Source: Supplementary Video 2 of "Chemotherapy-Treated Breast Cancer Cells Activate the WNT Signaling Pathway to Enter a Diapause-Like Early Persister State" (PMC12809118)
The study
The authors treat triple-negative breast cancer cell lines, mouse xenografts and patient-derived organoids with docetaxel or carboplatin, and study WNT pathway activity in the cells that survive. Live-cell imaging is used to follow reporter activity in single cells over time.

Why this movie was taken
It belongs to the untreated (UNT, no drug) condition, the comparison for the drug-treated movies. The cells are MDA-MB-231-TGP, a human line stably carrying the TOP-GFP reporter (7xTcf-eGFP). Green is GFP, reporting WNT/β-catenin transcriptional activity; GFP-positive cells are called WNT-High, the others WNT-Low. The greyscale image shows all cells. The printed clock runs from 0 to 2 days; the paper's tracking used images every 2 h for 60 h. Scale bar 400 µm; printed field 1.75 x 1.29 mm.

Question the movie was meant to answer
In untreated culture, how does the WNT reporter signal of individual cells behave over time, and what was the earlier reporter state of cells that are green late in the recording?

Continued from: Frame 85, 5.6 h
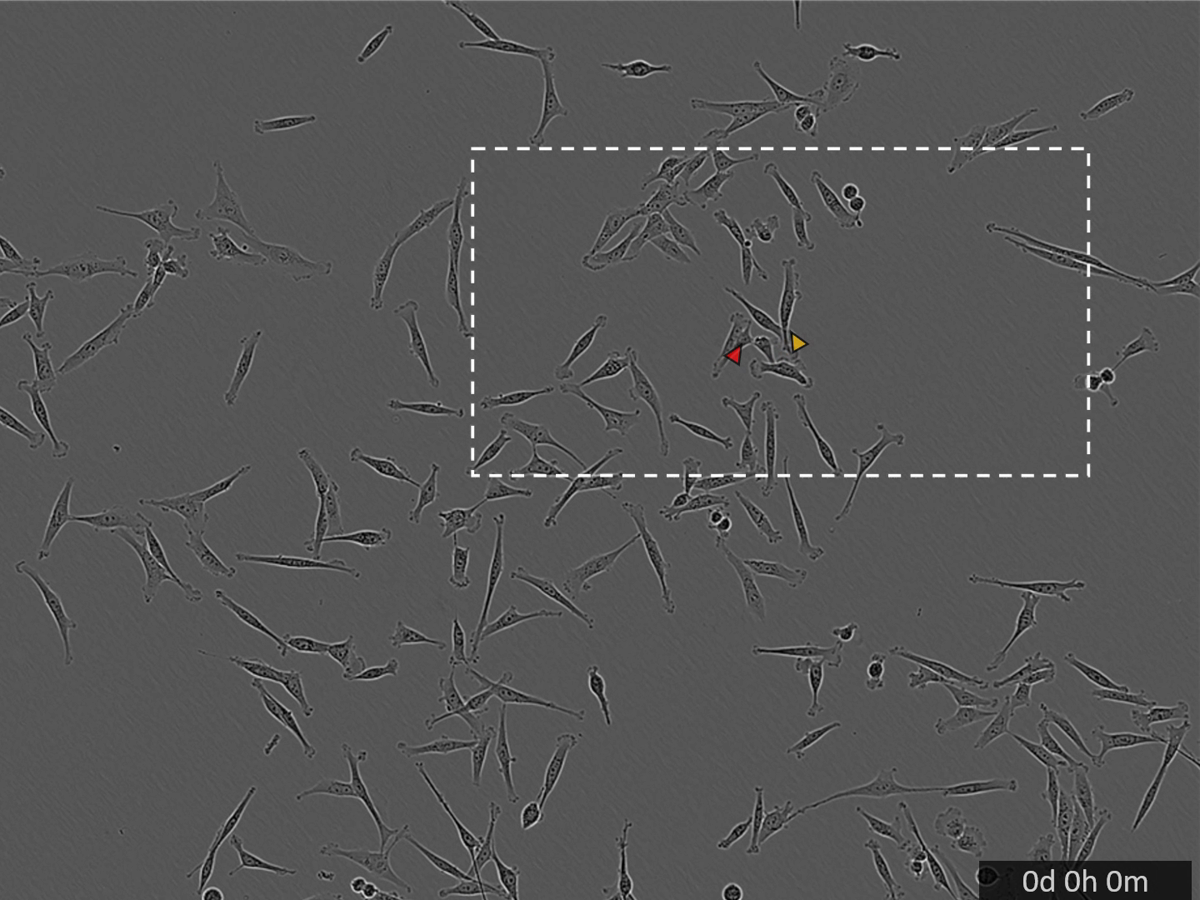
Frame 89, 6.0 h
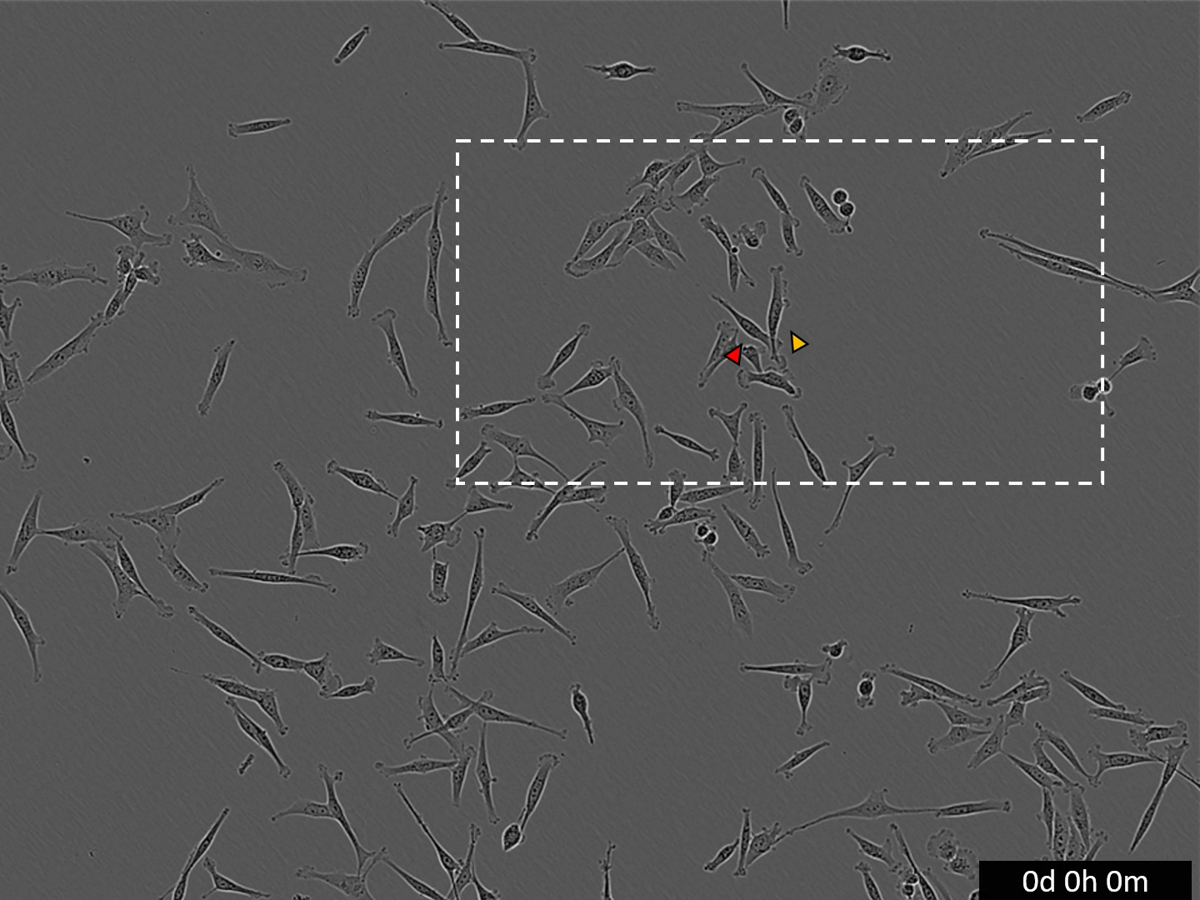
The cells are still at their starting moment: the clock reads zero, and the central knot keeps the same shapes, contacts and lack of visible GFP as the view enlarges. Nothing here bears on whether β-catenin/TCF output is stable or switching.

My earlier attempts to say which cells are marked should be set aside. One mark now lies between the broad cell and its small neighbour, while the other has been left over bare substrate beside the vertical spindle cell, because the cells slide beneath the marks. The chosen cells can be named only once the view settles and a mark follows a cell.

That matters for the biology because several cells in this knot lie within about one cell length of each other. MDA-MB-231 cells typically migrate tens of micrometres within hours, so neighbours here could soon swap places, and a wrong starting identity would assign later GFP to the wrong lineage.

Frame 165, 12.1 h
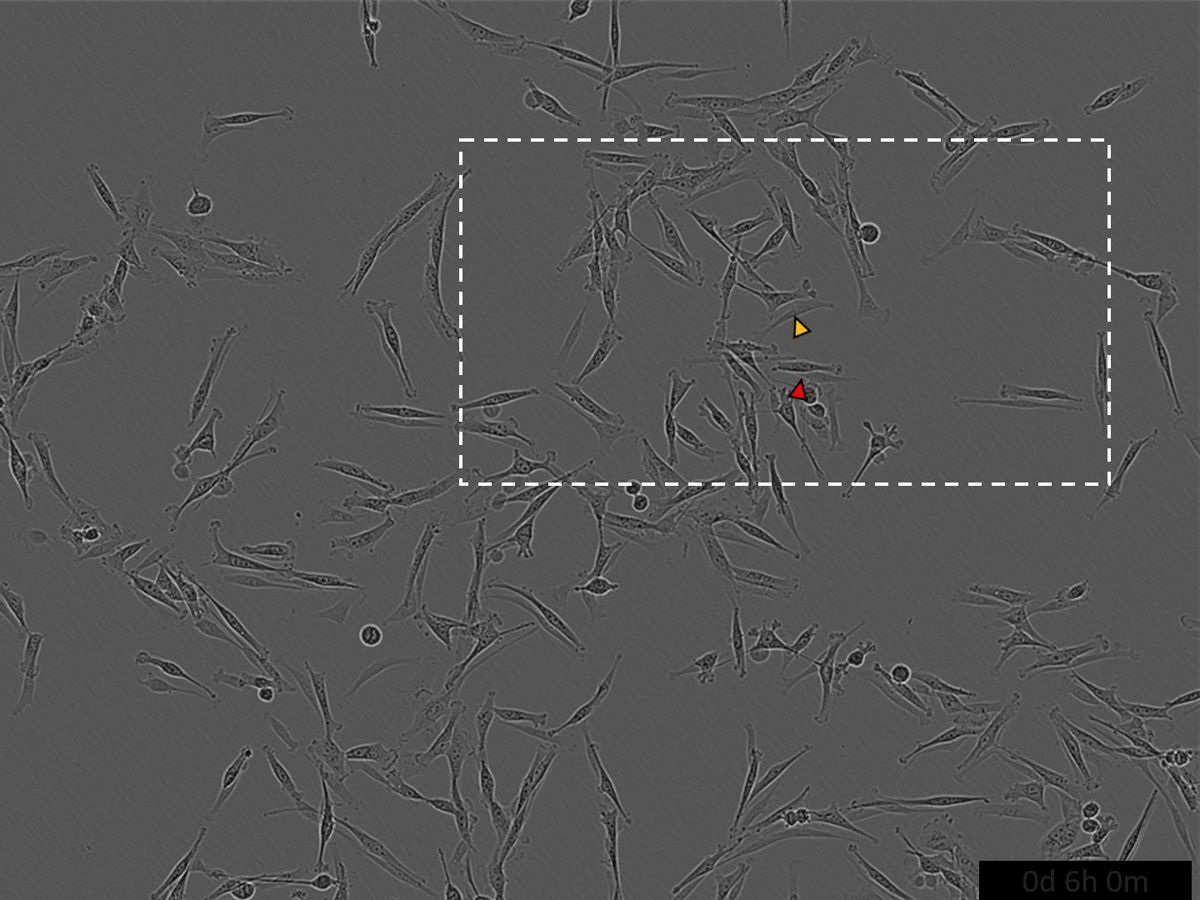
The untreated cells are now migrating and dividing, with the printed clock advancing from 0 to 6 h. The central knot has broken up: its spindle cells changed shape and rearranged within the first two hours, consistent with the weakly adhesive, mesenchymal motility of this line. The current frame blends two time points, so its faint doubled cells are not new daughters.

Proliferation looks asynchronous. The tight round pair in the upper group gave way to spindle cells by 2 h, probably daughters re-spreading after division. A large sphere then appeared near the knot, probably the vertical spindle cell rounding for mitosis, and by 4 h a small round cell and a ruffled, spreading cell lay nearby. By 6 h a rounded pair sits beside one mark. Without visible chromosomes, some of these could be dying or detaching cells.

No cell in view has gained visible GFP, so movement, contact and probable division have not by themselves brought detectable β-catenin/TCF output. The marks now shift with cells between images, but crowding still makes exact lineages uncertain.

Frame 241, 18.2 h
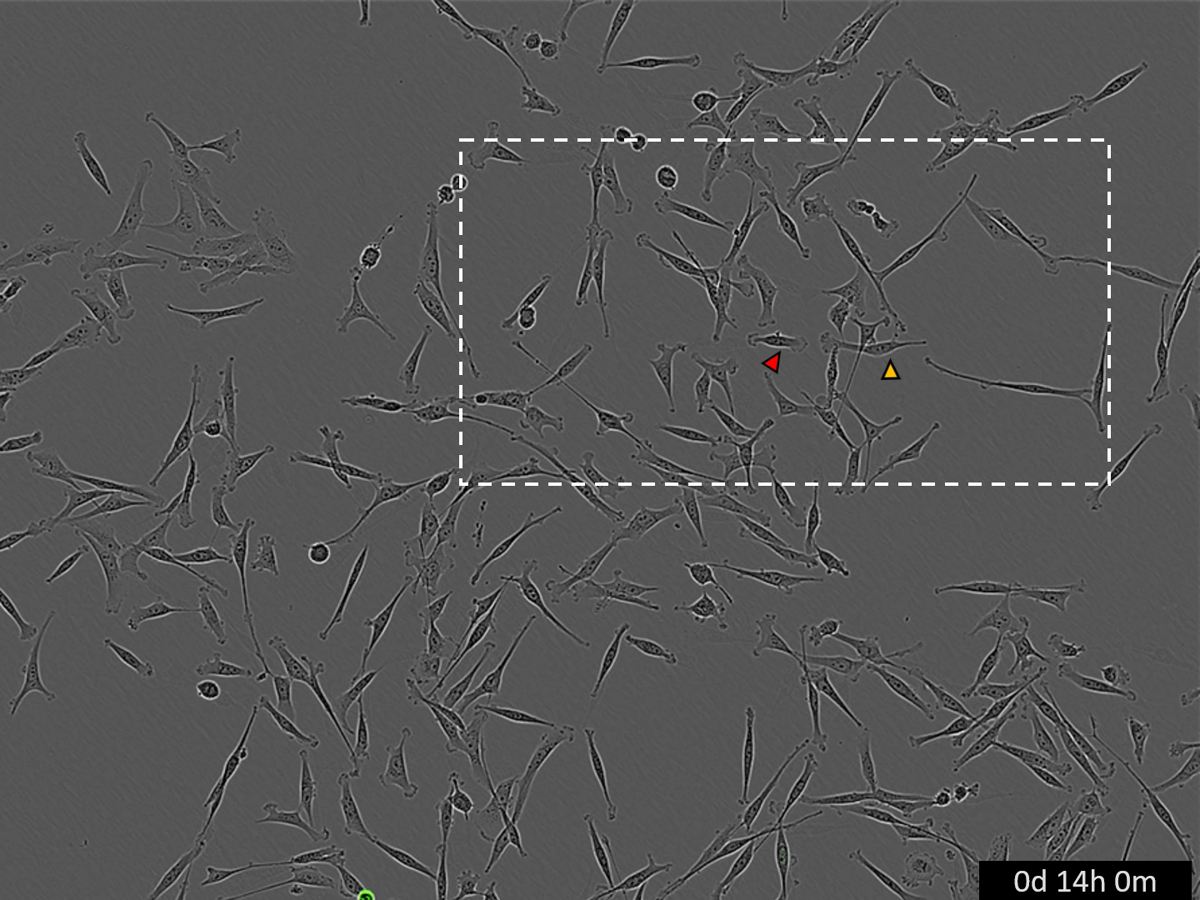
Most of the cells stay WNT-Low while they migrate and divide through 14 h. The rounded pair next to the knot at 6 h is replaced by short spindle cells by 8 h, which supports the earlier reading of division. Nearby, a many-armed cell gives way to a round pair at 8 h, and ruffled, spreading cells occupy that spot by 10 h, consistent with mitotic rounding followed by daughters re-adhering.

The two marked cells lie almost end to end at 10 h, then are more than a cell length apart by 12 h. Both still lack visible GFP at 14 h, so neither migration nor loss of contact has raised detectable TCF output. Two-hour gaps leave their tracks somewhat uncertain.

A bright rounded GFP-positive cell reaches the lower edge at 14 h. The authors' companion untreated recording shows this same field framed lower, and it follows this cell back to the WNT-High cluster present at time zero, positive in every image whether spread or rounded. It is therefore a persisting WNT-High cell, not a WNT-Low to WNT-High transition. Farther along the same edge, a spread spindle carries GFP just above the limit of detection, so attached cells can also hold low reporter levels.

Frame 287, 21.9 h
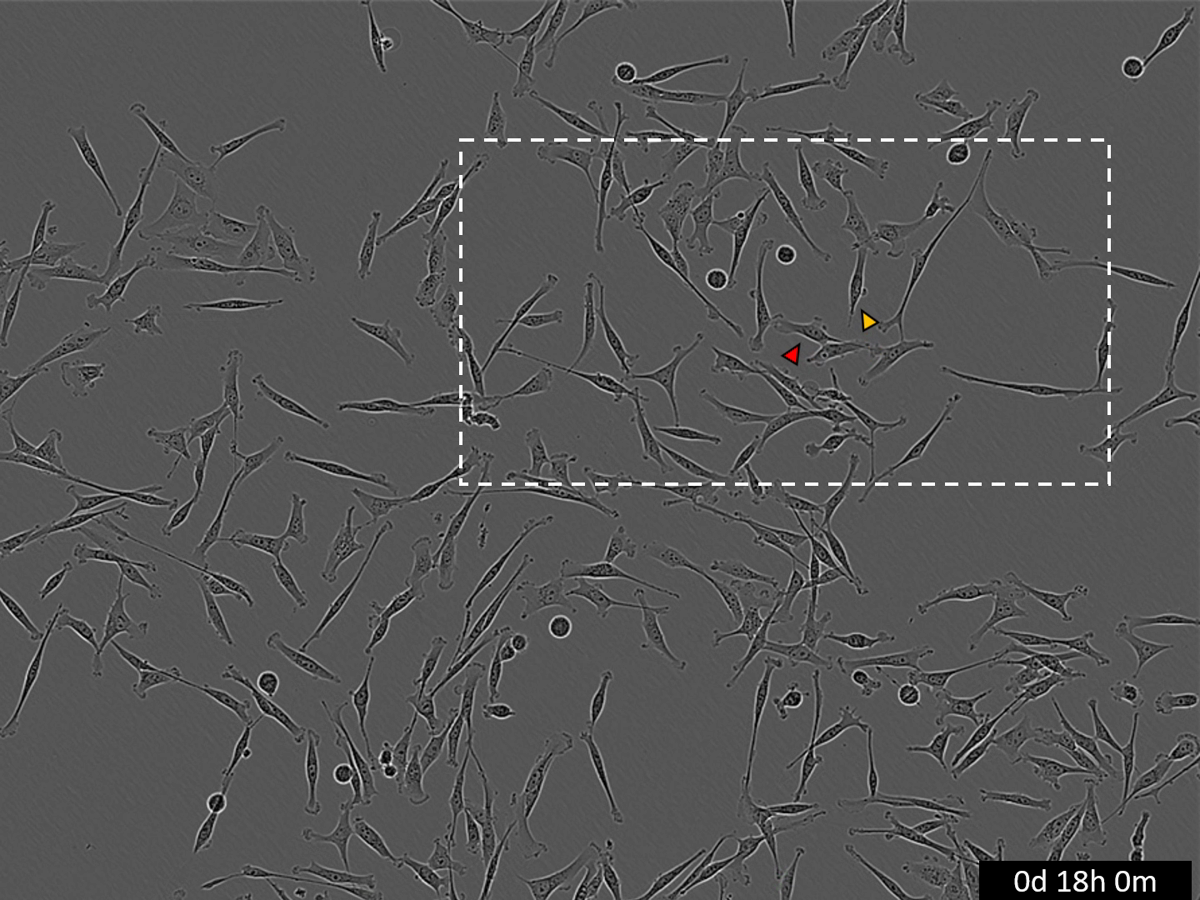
The cells keep migrating and probably dividing through 18 h, and the marked cells still lack visible GFP. The two had drawn apart, come close again by 16 h, then sit slightly further apart at 18 h. Their contacts are therefore transient, typical of this weakly adhesive line, and regained proximity has not brought detectable TCF output. Crowding at 16 h again makes their identities provisional.

Below the outlined region, a sphere at 16 h gives way to a small round pair nearby by 18 h, consistent with division, while new spheres appear inside the outline, probably cells rounding for mitosis.

The bright rounded WNT-High cell has left view by 16 h; in the companion recording of this field it lies just beyond the lower edge, still positive. The faintly positive spindle farther along that edge is replaced at 16 h by a tight round pair with clearer GFP, and by 18 h only spread cells without visible signal lie there, also in the companion view, which extends beyond the edge. Stable eGFP would not normally vanish in two hours, so a low GFP level was probably concentrated when the cell rounded for division, then shared between daughters and thinned below detection as they re-spread. Some cells scored WNT-Low may therefore carry reporter below the visible threshold.

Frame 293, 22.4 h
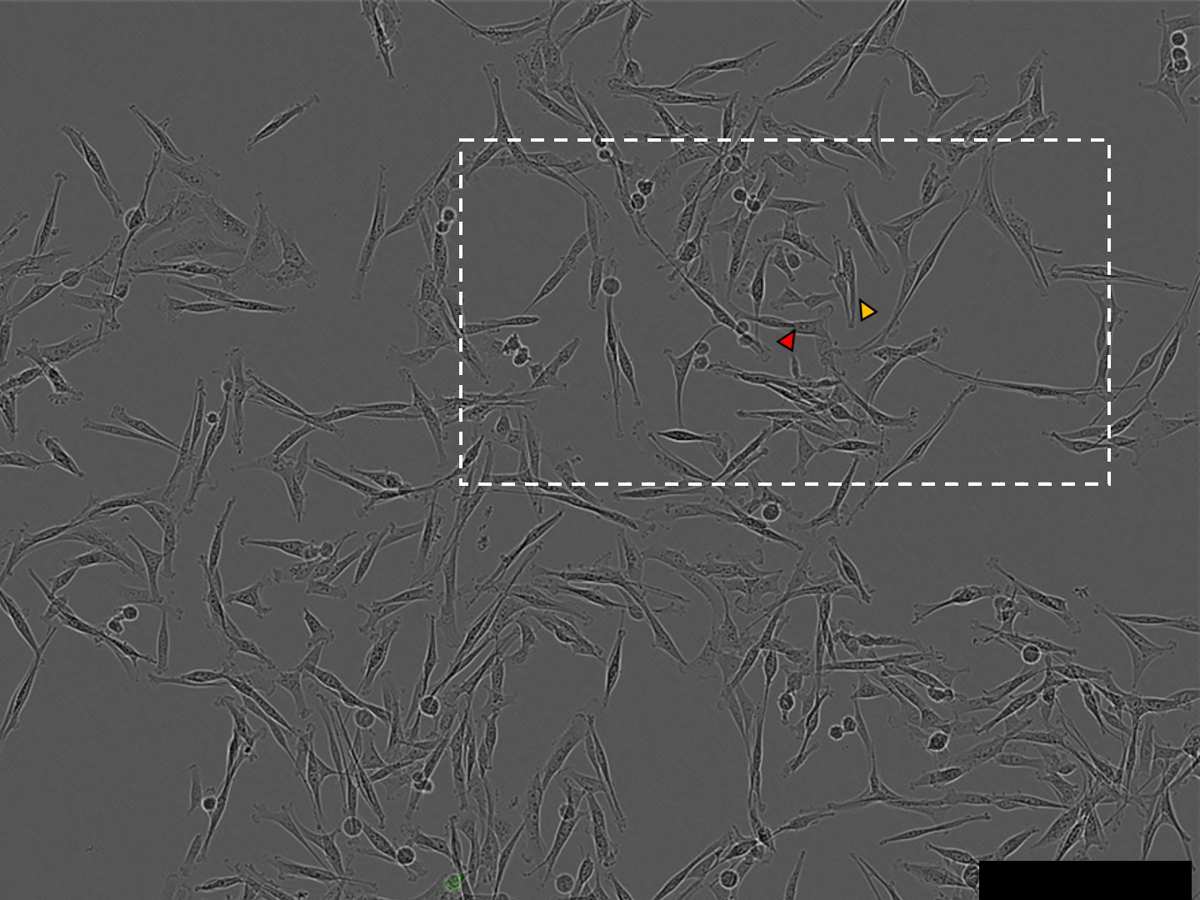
The culture goes on dividing asynchronously while nearly all cells stay WNT-Low. Several small round pairs lie among the spindle cells, including one above the knot and two near the marked cells. These are probably new daughters, although a few round bodies could be dying cells. The recording cuts here from the 18 h image to a blend of two other moments with a blank clock, so cells cannot be followed smoothly across this point, crossed or paired spindles cannot be counted as extra cells, and the fate of the two spheres seen at 18 h is uncertain.

A trace of GFP, barely above background, now lies over a long spindle cell beside the second mark. If real, it is the first reporter signal near the marked cells, in a spread cell where rounding cannot explain it. The cell by the first mark still shows none.

The bright GFP-positive body is visible again at the lower edge. In the companion recording of this field it is the persisting WNT-High cell crossing back over the border, so its return is neither a new activation nor rapid loss and regain of GFP.

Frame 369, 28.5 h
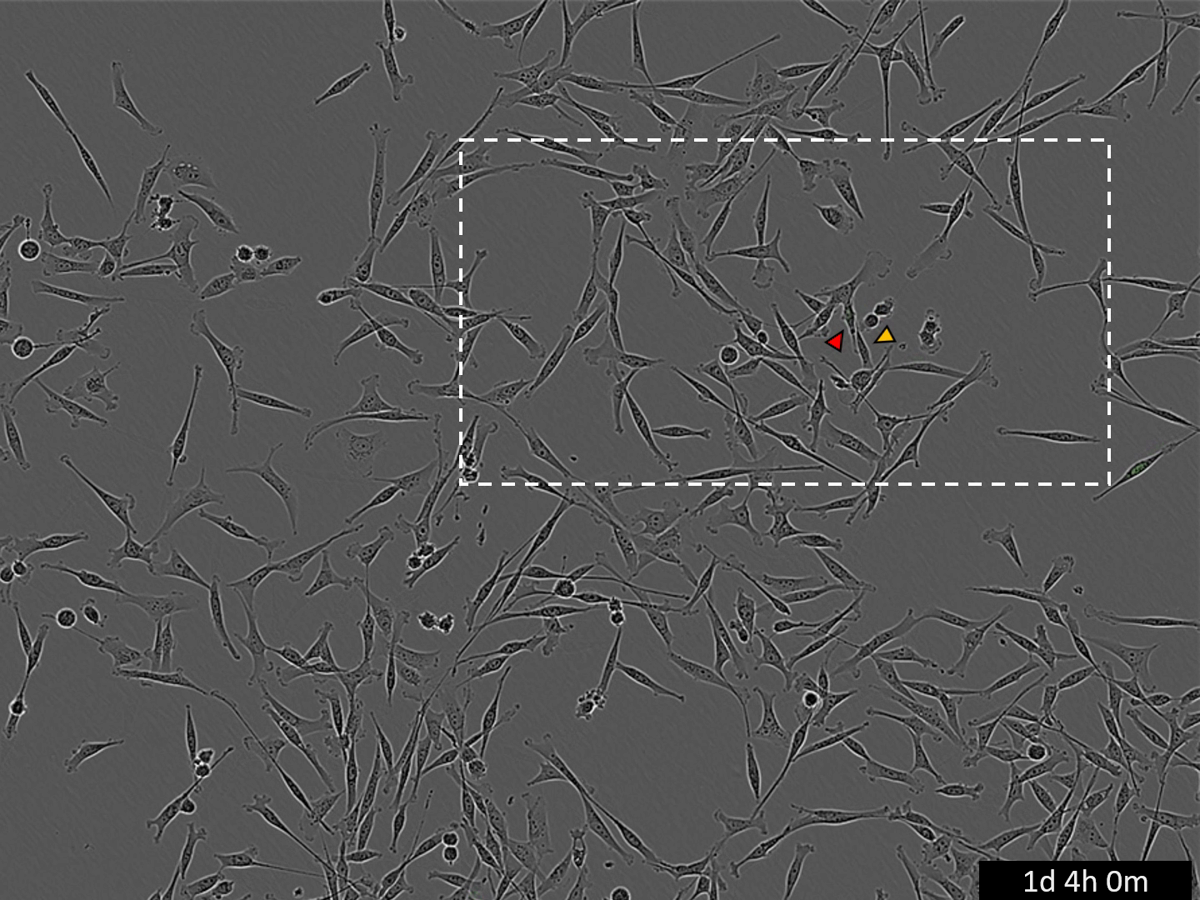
WNT reporter signal is now present among the marked cells, while the culture keeps dividing and migrating. At 22 h the long, spread spindle beside the second mark carries weak GFP. At 24 h a small, ruffled body at that mark is brighter, probably the same cell rounded, perhaps around division, with its GFP concentrated. At 26 h two slender cells lie side by side between the marks with faint GFP, mostly in the one nearer the first mark, and at 28 h a spread spindle there is still faintly positive. Signal in flattened cells before and after the compact stage argues against a dying, autofluorescent body and suggests that low β-catenin/TCF output began by 22 h. Contact between the two cells leaves it unclear which one carries it at each step.

Just beyond the outline's lower corner, a spread spindle without visible GFP at 24 h is followed at 26 h by a similar spindle in the same place with clear GFP, kept at 28 h. Rounding cannot explain this. Either that cell crossed the detection threshold in view, or a positive cell replaced it between images. A round pair near the marks also shows weak GFP at 26 h where an unlabelled spindle had been, which may again be low reporter made visible by rounding.

The bright cell at the lower edge moves to the border and is out of view at 28 h; it stays positive beyond the edge in the companion recording, so this is exit, not reporter decay.

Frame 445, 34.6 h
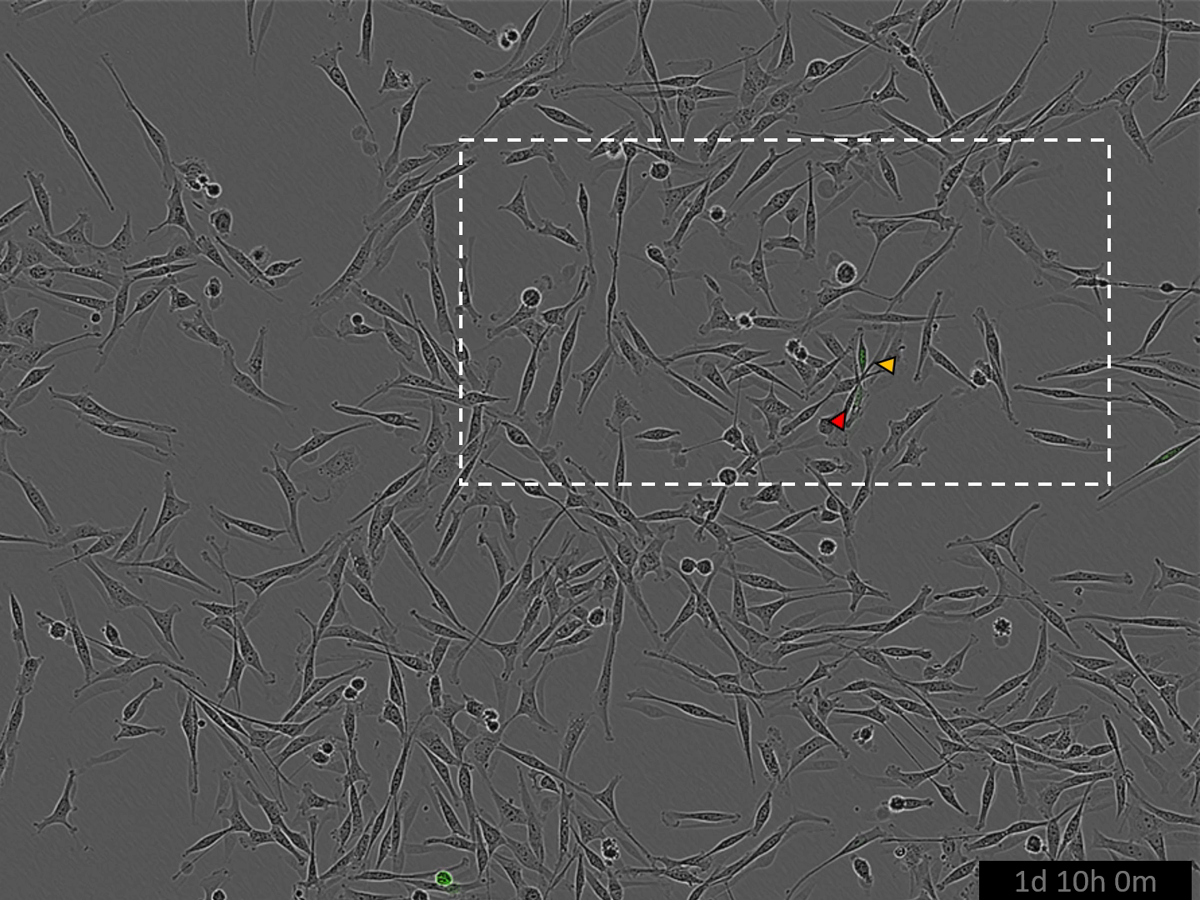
WNT reporter output is now rising in the marked cells, which carried only weak signal through 28 h. At 30 h two slender cells lie between the marks, one with clear GFP and its neighbour only just detectable; by 32 h both are similarly positive, and by 34 h they lie nearly end to end, one by each mark, with the cell nearer the second mark brighter. These cells are spread, so rounding cannot explain the signal, and its growth across successive images points to accumulating GFP. β-catenin/TCF transcription presumably rose hours earlier, in keeping with the faint GFP seen in this pair of neighbours since 22 h. Most close neighbours remain WNT-Low, so a shared inherited state or a very local signal is likelier than a culture-wide WNT rise, though crowding and two-hour gaps leave kinship unproven.

The spindle cell outside the outline's lower corner stays positive through 34 h, consistent with sustained reporter signal. The round positive cell back at the lower edge by 32 h is, in the companion recording of this field, the same cell that has been WNT-High since time zero. New spheres and round pairs suggest continuing division, mostly without visible GFP.

